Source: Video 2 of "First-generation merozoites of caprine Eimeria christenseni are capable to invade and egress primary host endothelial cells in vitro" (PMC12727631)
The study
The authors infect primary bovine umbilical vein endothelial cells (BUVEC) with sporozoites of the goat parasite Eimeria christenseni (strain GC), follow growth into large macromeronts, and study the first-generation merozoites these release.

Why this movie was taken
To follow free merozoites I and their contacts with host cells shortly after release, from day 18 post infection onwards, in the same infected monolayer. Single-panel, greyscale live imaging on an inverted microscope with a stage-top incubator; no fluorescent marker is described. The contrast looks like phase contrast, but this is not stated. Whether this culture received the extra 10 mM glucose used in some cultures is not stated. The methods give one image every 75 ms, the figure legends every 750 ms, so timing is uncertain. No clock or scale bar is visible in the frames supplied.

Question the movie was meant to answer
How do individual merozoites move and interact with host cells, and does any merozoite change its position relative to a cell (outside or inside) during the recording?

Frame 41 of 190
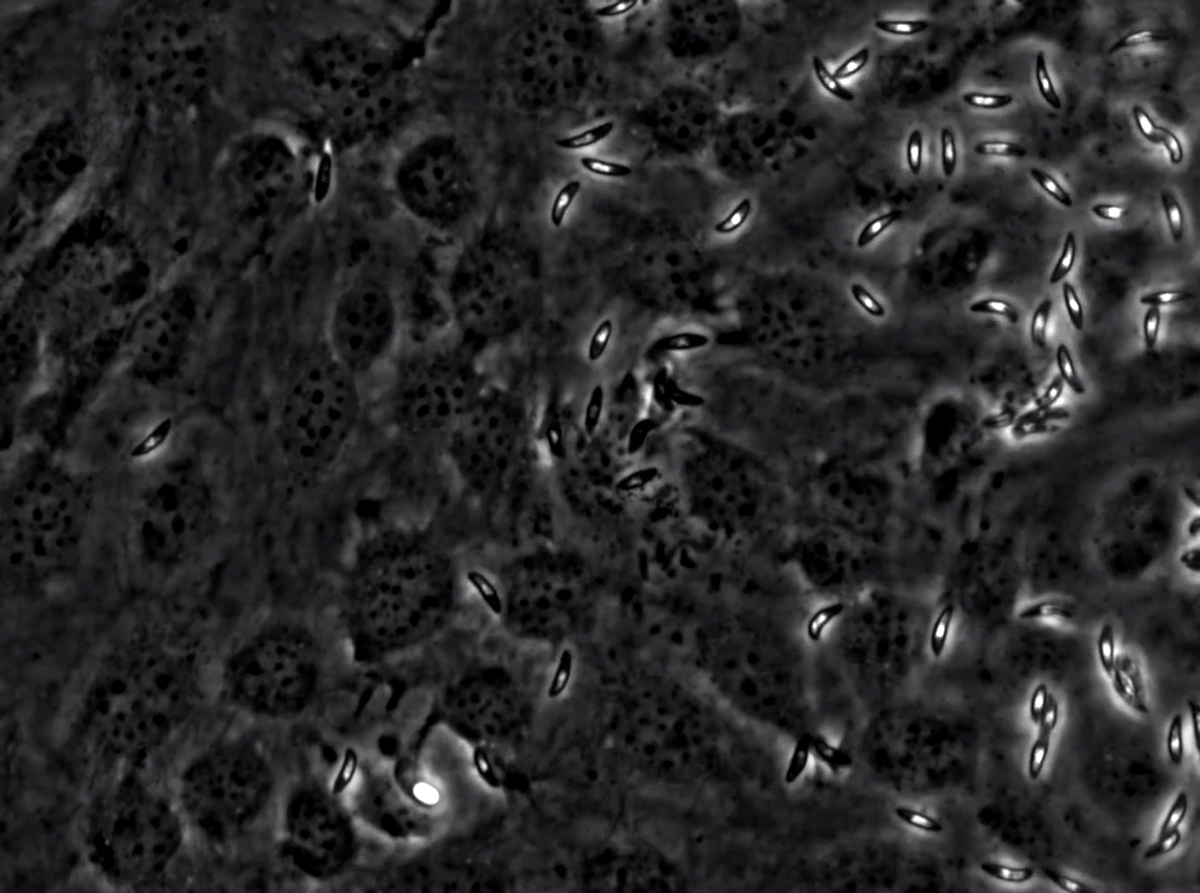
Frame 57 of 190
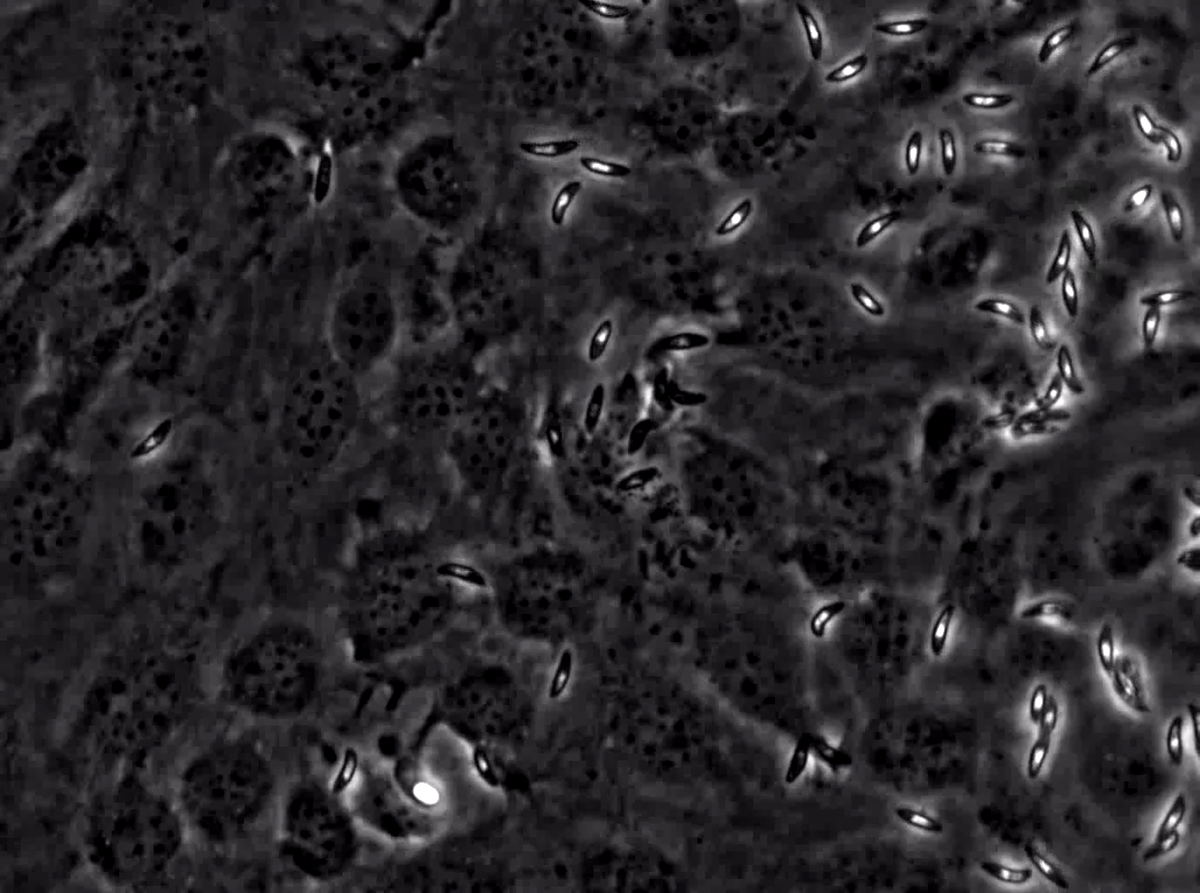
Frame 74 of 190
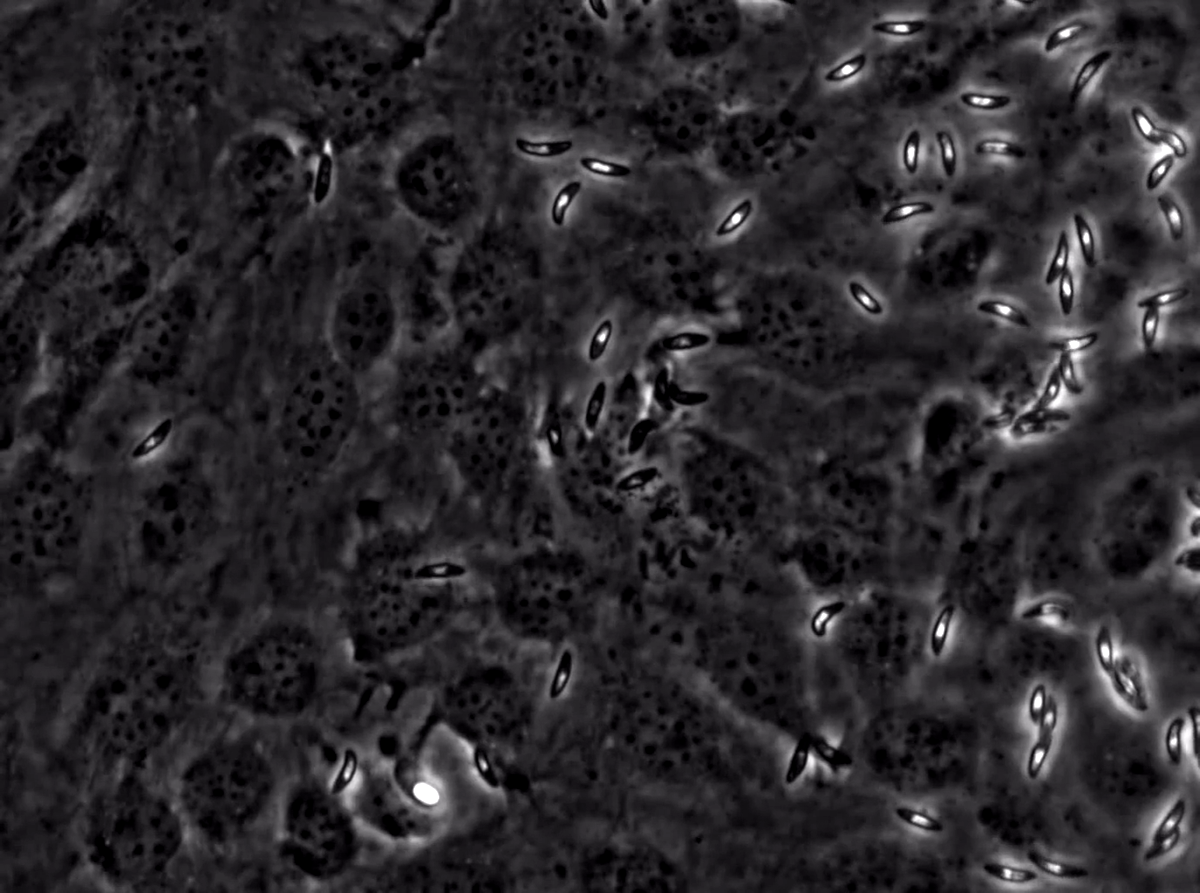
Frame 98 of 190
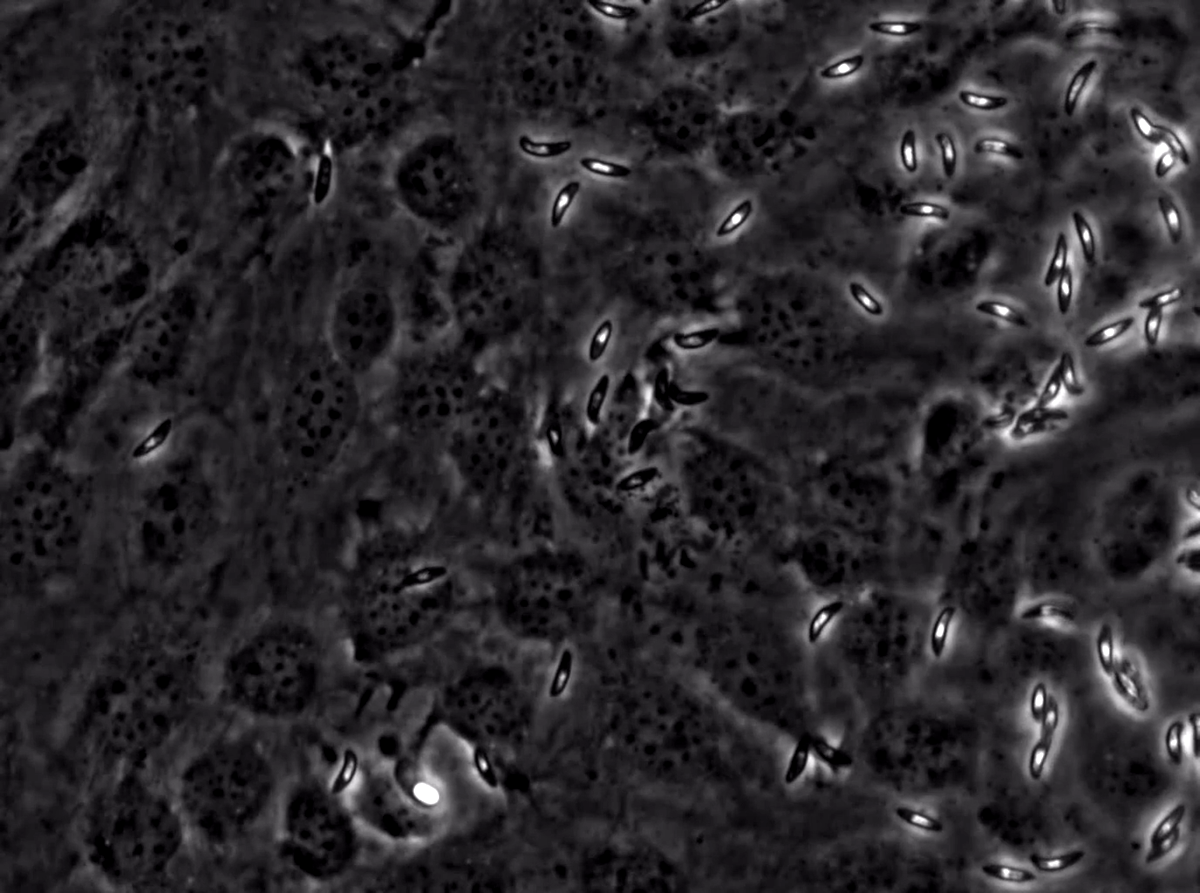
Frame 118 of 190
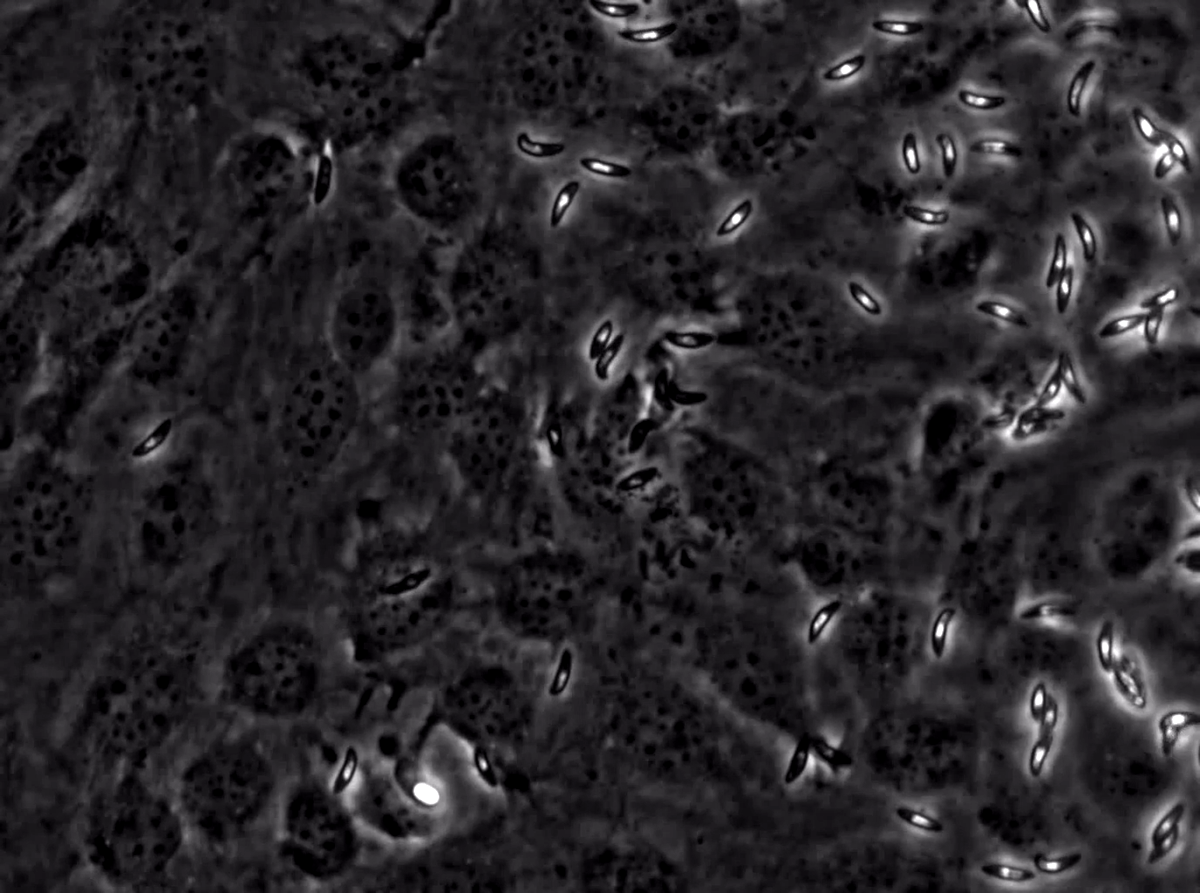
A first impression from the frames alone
A haloed merozoite slides over a host nucleus, loses its halo and bright core, and nearly stops: best entry candidate. Seen: the zoite is bright and haloed between nuclei, turns and glides to the nucleus rim, then creeps farther while its core and halo fade (about 74-118) and its motion nearly stops. A parked neighbour stays bright, so general defocus is unlikely. Established: zoite invasion normally uses a moving junction with a constriction. Inference: it may have moved into or under the cell and then slowed in a crowded space. No constriction is clearly resolved, and the dark nucleus itself could reduce contrast.

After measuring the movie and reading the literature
Parasite dims and stops over host nucleus
A gliding goat-parasite merozoite moves over a host cell's nucleus, dims and nearly stops; the source paper already shows this very event as invasion, but other merozoites dim without settling, so the dimming does not prove that it went inside.

The tests that would settle this, an inside/outside antibody, a membrane or junction marker or a z-stack, cannot be run on these files. The control that could be run came out mainly against dimming as proof of entry.

What is seen is one event. An Eimeria christenseni merozoite glides between two host nuclei, turns, runs onto the left nucleus and slows unevenly from about 2.5 to 0.2 pixels per frame. Its core falls from about 145 to 33 grey levels and its halo from 160 to 78, while a parked neighbour stays at 121-139. Focus of the whole field is not the cause. Nor is a darker nucleus enough: with the earlier background subtracted, the flank halo is unchanged across the rim and darkest part, and falls only further in, finally to 18. A dark granule near that spot limits the point.

I then measured other zoites the same way. The second zoite in Video_1, which the paper says failed to enter, dims to a core of 45 at the same nucleus. It was also dim over the neighbouring nucleus and brightened after leaving. A glider beside a nucleus falls to 56 and recovers, and the focal zoite itself dipped to 96-106 while turning off the nucleus. Core dimming is therefore not specific. The halo is more distinctive: the focal minimum of 18 is below every value sampled in the four comparison tracks, the lowest of which was 34. But the zoite that rests over this nucleus in Video_1, which the paper says is the same one inside the cell, has a halo of 59-65 and a core of 88-103. Either the files differ in focus, or the low halo is not what being inside looks like. I found no narrowing travelling along the body, although the paper says one is clearly visible; I had no positive case to test my method.

In favour of entry remain the near stop, the depth of the halo loss, and, in Video_1, a long rest followed by departure that leaves a bright footprint. I put entry, or a deep pocket, at about 50%; a surface groove, a place beneath the cell, or pose share the rest. Membrane crossing and the cause of slowing are untested.

The finding is not new. Figure 3 shows this very event and Figure 4 the later exit; the authors call it invasion within 6 seconds. File numbers are swapped relative to the captions. Nearest independent behaviour is E. bovis sporozoites leaving and re-infecting cells and Plasmodium sporozoites crossing cells. What is left as new is a caution about reading phase dimming as entry.

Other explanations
1) Surface zoite pressed into a groove or flattened over the domed nucleus, about 28%. For: the failed invader falls to core 45 at the same nucleus and zoites off or beside nuclei also dim. Against: its halo stayed 67-79 there, while the focal halo fell to 18; long rest and footprint. 2) Beneath the cell, between cell and dish, about 12%. For: would dim and slow too. Against: the paper places it above the nucleus, but nothing measured excludes it. 3) Pose, tilt or local focus of the zoite alone, about 10%. For: reversible core dips while gliding, and the brighter state in Video_1. Against: lasts about 70 frames while it comes to rest; separate files may also differ in focus, which cuts both ways. 4) Nuclear darkness alone: unlikely, since corrected halo is unchanged across the darkest part, although the granule near x 405-420 limits this. 5) Global defocus, drift or repeated frames: rejected.

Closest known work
Nearest: PMC12727631 (opened), same zoite, same claim. Left as new: only the measurements and the finding that core dimming is not specific. PMC8319763 (opened, passages): E. bovis sporozoites egress from BUVEC and occasionally re-infect cells of the same layer; other species and stage. PMC2963283 (opened): Plasmodium sporozoites cross cells, some wrapped in host membrane; similar temporary passage, with membrane markers. PMC6893294 (opened, passages): Toxoplasma entry through a junction with body constriction, the signature not resolved here. PMC8247013 (search abstract only): review of traversal and productive invasion. Source refs 13 and 22 were not opened.

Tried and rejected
Core brightness as an inside/outside marker: rejected, because it falls in zoites not shown to enter and recovers. Halo loss as a lasting marker: rejected, because the resting zoite in Video_1 has halo excess 59-65. Constriction: not found in the width maps, but there was no known constriction to test the method on, so this is a weak negative. First threshold tracker failed in 190 of 190 frames. Global defocus, drift and repeats rejected. One import failed.

